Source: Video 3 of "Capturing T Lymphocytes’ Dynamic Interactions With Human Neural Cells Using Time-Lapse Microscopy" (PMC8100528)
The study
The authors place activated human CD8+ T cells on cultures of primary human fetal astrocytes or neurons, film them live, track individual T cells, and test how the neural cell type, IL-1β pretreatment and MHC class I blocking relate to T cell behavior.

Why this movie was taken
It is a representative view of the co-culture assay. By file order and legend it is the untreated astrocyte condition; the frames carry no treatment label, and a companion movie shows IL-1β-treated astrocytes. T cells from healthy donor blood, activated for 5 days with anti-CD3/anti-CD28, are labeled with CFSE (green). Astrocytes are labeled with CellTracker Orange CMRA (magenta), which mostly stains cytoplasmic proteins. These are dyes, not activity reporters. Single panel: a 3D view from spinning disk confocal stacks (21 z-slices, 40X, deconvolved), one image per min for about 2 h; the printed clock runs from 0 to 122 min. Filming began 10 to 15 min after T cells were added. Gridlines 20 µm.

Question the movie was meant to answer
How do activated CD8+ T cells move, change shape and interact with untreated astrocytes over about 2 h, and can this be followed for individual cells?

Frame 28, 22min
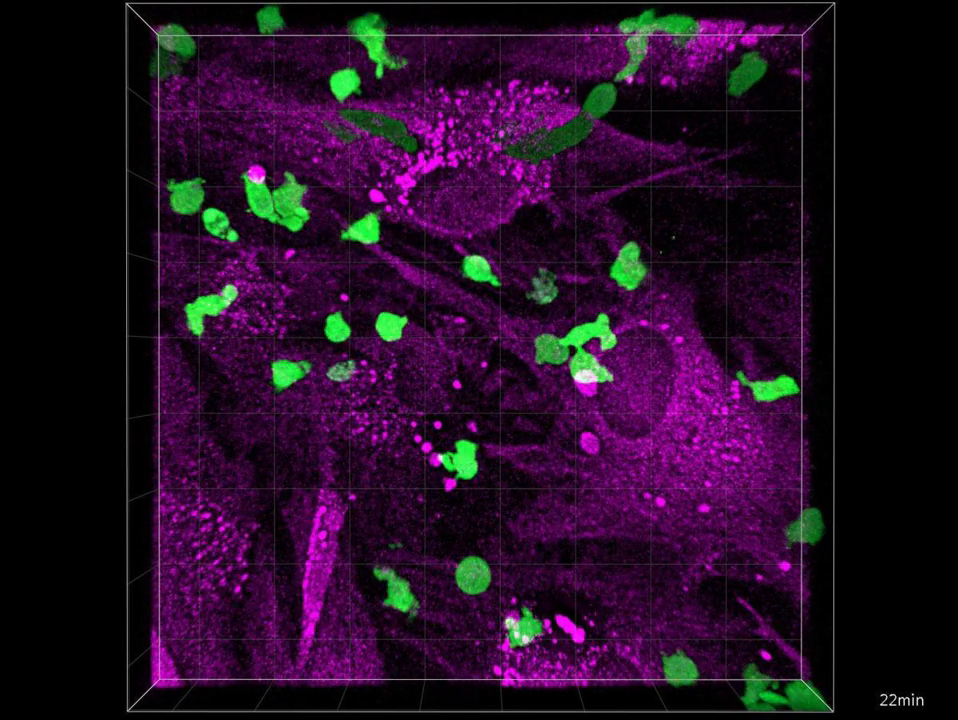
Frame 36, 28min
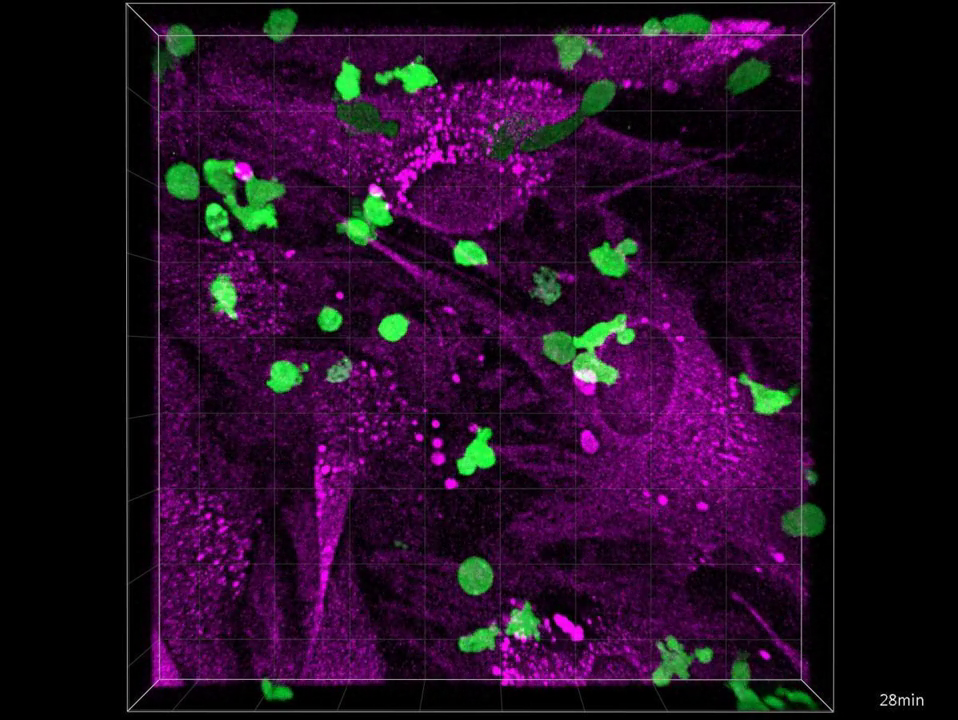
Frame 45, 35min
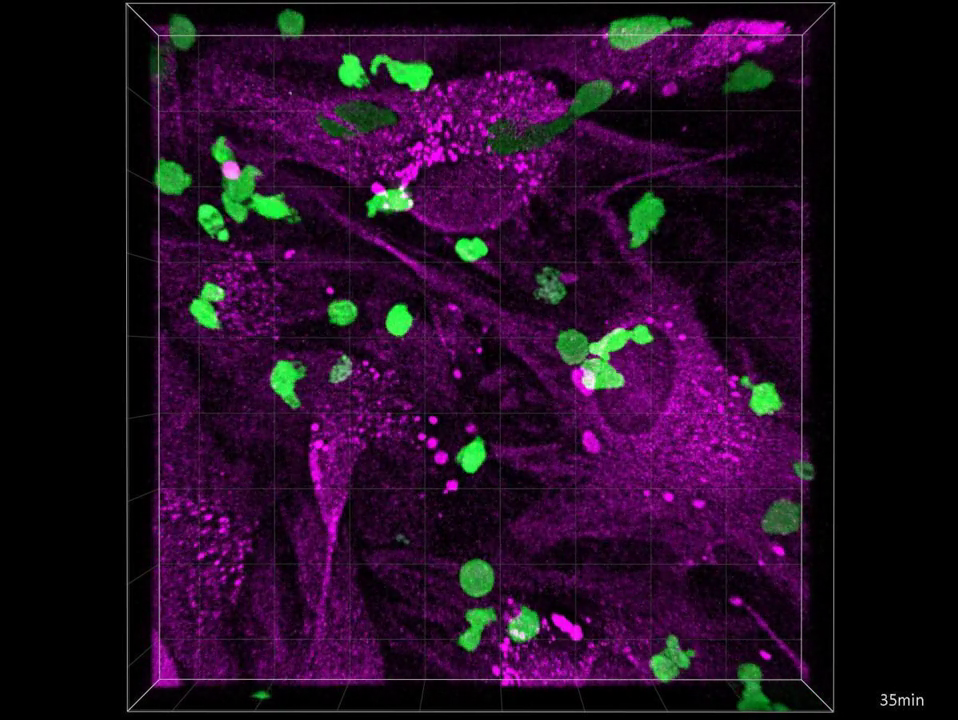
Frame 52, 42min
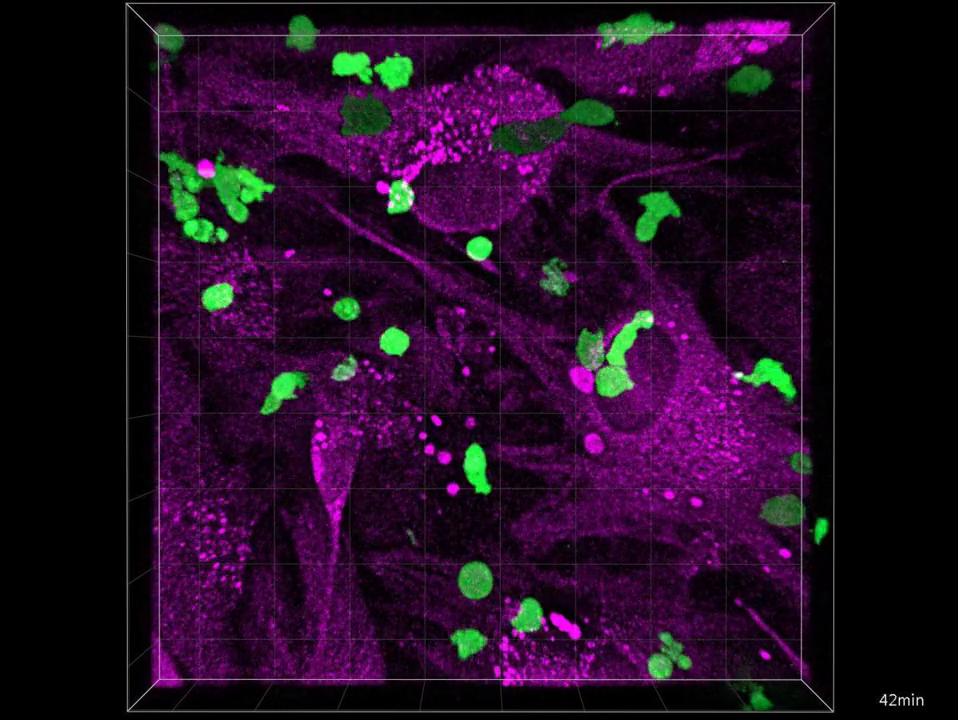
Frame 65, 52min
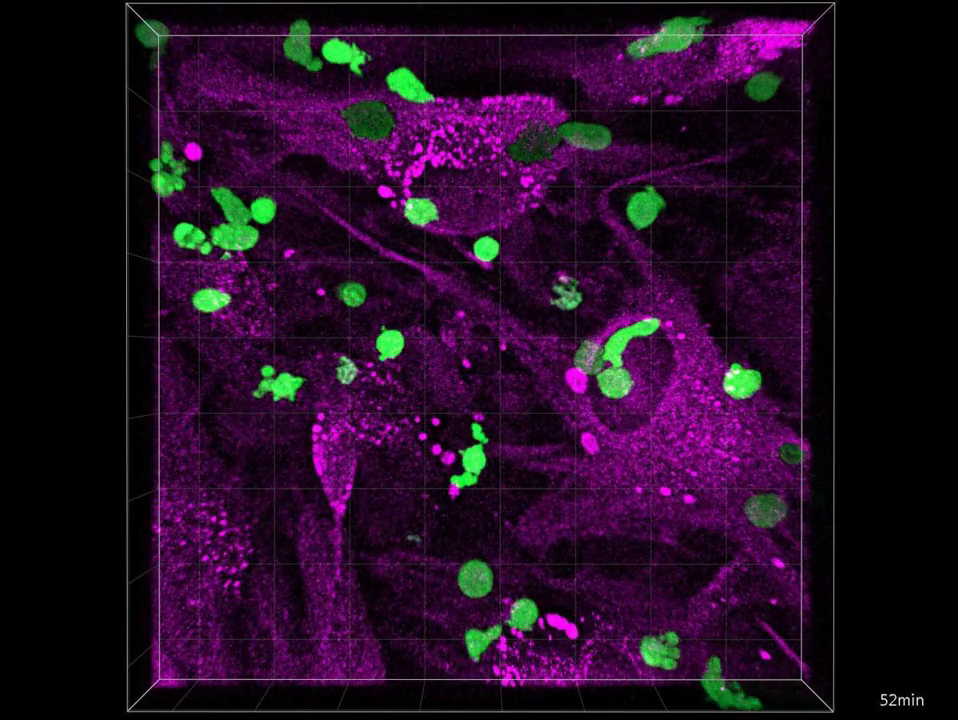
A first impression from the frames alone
One stationary round T cell loses most of its CFSE signal over about half an hour while its round neighbour stays bright. Seen: at 22-24 min the two spheres are similarly bright. From about 27 min the left one dims and becomes mottled with dark internal structure (39-42 min). At 49 min it shows a blurred cap on one side, and from 52 min it is a small, dim, smooth disc that barely moves to the end. The notes never describe this. Known: CFSE is covalently bound to proteins, so one intact cell should not lose it selectively over tens of minutes, and bleaching should affect the neighbour too. Inference: slow membrane failure and protein leakage (lytic death without fragmenting), or the cell sinking beneath an astrocyte so that overlying material attenuates it. The first would be a second death-like route, distinct from the beaded T cell; the second would be sub-astrocyte entry without visible crawling.

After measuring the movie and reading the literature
One T cell rounds up and slowly fades
One moving CD8 T cell on untreated astrocytes stops, becomes a small ball and loses about half of its displayed green dye over the next hour and a half without visible blebbing, perhaps because it is dying, although no death marker was used.

What cannot be shown comes first: no death marker was used and the movie is a rendered, normalised projection, so neither death nor dye leakage is tested here.

What is seen concerns one cell, 1 of 35 long tracks in the movie. It begins as an ordinary ruffled, moving CD8 T cell. Around 20-24 min it stops changing shape and contracts; projected area drops from 861 to 553 px between frames 26 and 31 and later settles near 440 px. From then on it is a smooth small ball, and its displayed green falls steadily from 236 to 106 in the core, with a rank correlation with time of -0.99. The loss runs to the end of the film, so 'half an hour' covers only its first part. No blebs or fragments are visible.

The round neighbour is a weak control because it sits near the display ceiling at 247-250. Unsaturated cells serve better: a fixed sphere falls at 0.24%/min against 0.75%/min for the target, and the median track is flat. Normalisation over time makes absolute trends unreliable, but differences between cells in the same frames remain.

Several measurements narrow the claim. Two objects that are dim and mottled from the start also fade late, one faster than the target, so after frame 70 the target is one of three clear faders among 32 tracks. They look like corpses, which fits fading as a late sign of death, but that is inference. The sphere itself loses 25%. Magenta relative to green rises in the target, as attenuation under an astrocyte would predict, although absolute magenta falls. The 49 min cap changes side as the cell moves and no halo rises above background, so leakage is not seen.

Best explanation, inferred at about 55%: the cell is dying in a contracted, bleb-free form and slowly losing labelled protein. A living cell with altered dye or rendering, a change of height, bleaching and entry under an astrocyte share the rest.

The paper reports rare blebbing T cells and arrows two others in this movie; Figs 1-5 and the supplement text do not show or plot this fading. CFSE loss is an established readout of lysis, so the kind of event is known. It was found in 0 of 1 testable other movie; the neuron movies carry an overlay. The raw stack with an impermeant DNA dye would settle it.

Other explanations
1) Living quiescent round cell with dye efflux or a changed rendering path, about 15%. Rounding is common here and is a normal class in the paper; but most other round cells keep their signal.
2) Height change, rising towards or partly out of the stack, about 12%. Loosely attached cell; z cannot be measured. Against: nearly constant disc after frame 70 while the core falls.
3) Bleaching plus normalisation and display scaling as the main cause, about 10%. For: sphere -25%, neighbour near saturation, magenta background also drops by about 14%. Against: three times the sphere's slope, median track 0.0.
4) Sub-astrocyte entry or attenuation, about 8%. For: magenta relative to green in the core rises from 0.29 to 0.47, as it would under overlying cytoplasm. Against: absolute magenta-channel signal over the core falls (blue 66 to 55), the site is magenta-poor (ring 40 to 30), and it stays a compact jittering disc; the ratio rises because green falls.
5) Identity swap: excluded by the frame views.

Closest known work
Nearest for the signal: PMC3442097 (opened, abstract-length). The RFADCC assay scores killed targets by loss of intracellular CFSE with retained membrane dye PKH26, so CFSE loss is a used sign of lysis; it also found monocytes, not NK cells, behind the CFSE-negative PKH26+ population, a caution about that readout. Differs: flow cytometry of a target line, no time course in one T cell.
PMC8100528 (source, opened): blebbing T-cell death in the same movie; this cell does not bleb.
PMC12384366 (opened, passages): live imaging of HeLa cells, contraction and blebbing in apoptosis, leakage and rupture within minutes in necrosis. Differs: chemical triggers, label-free, another cell type.
PMC4619620 (abstract only): calcein release as a killing assay, another dye.
Left as new: only the time course of one fading CD8 T cell on astrocytes. My searches were limited.

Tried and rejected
The 49 min cap as a leakage halo: not supported, it changes side with movement. (199,53) as a second case: it leaves at the box corner. (562,294) and (344,390): real late fading, but both are dim and mottled from the start, so not the same sequence; they do weaken any claim that fading is unique. Video_4 candidates: no matching sequence. Neuron movies: overlay prevents the test. Saturated neighbour as sole bleaching control: downgraded.

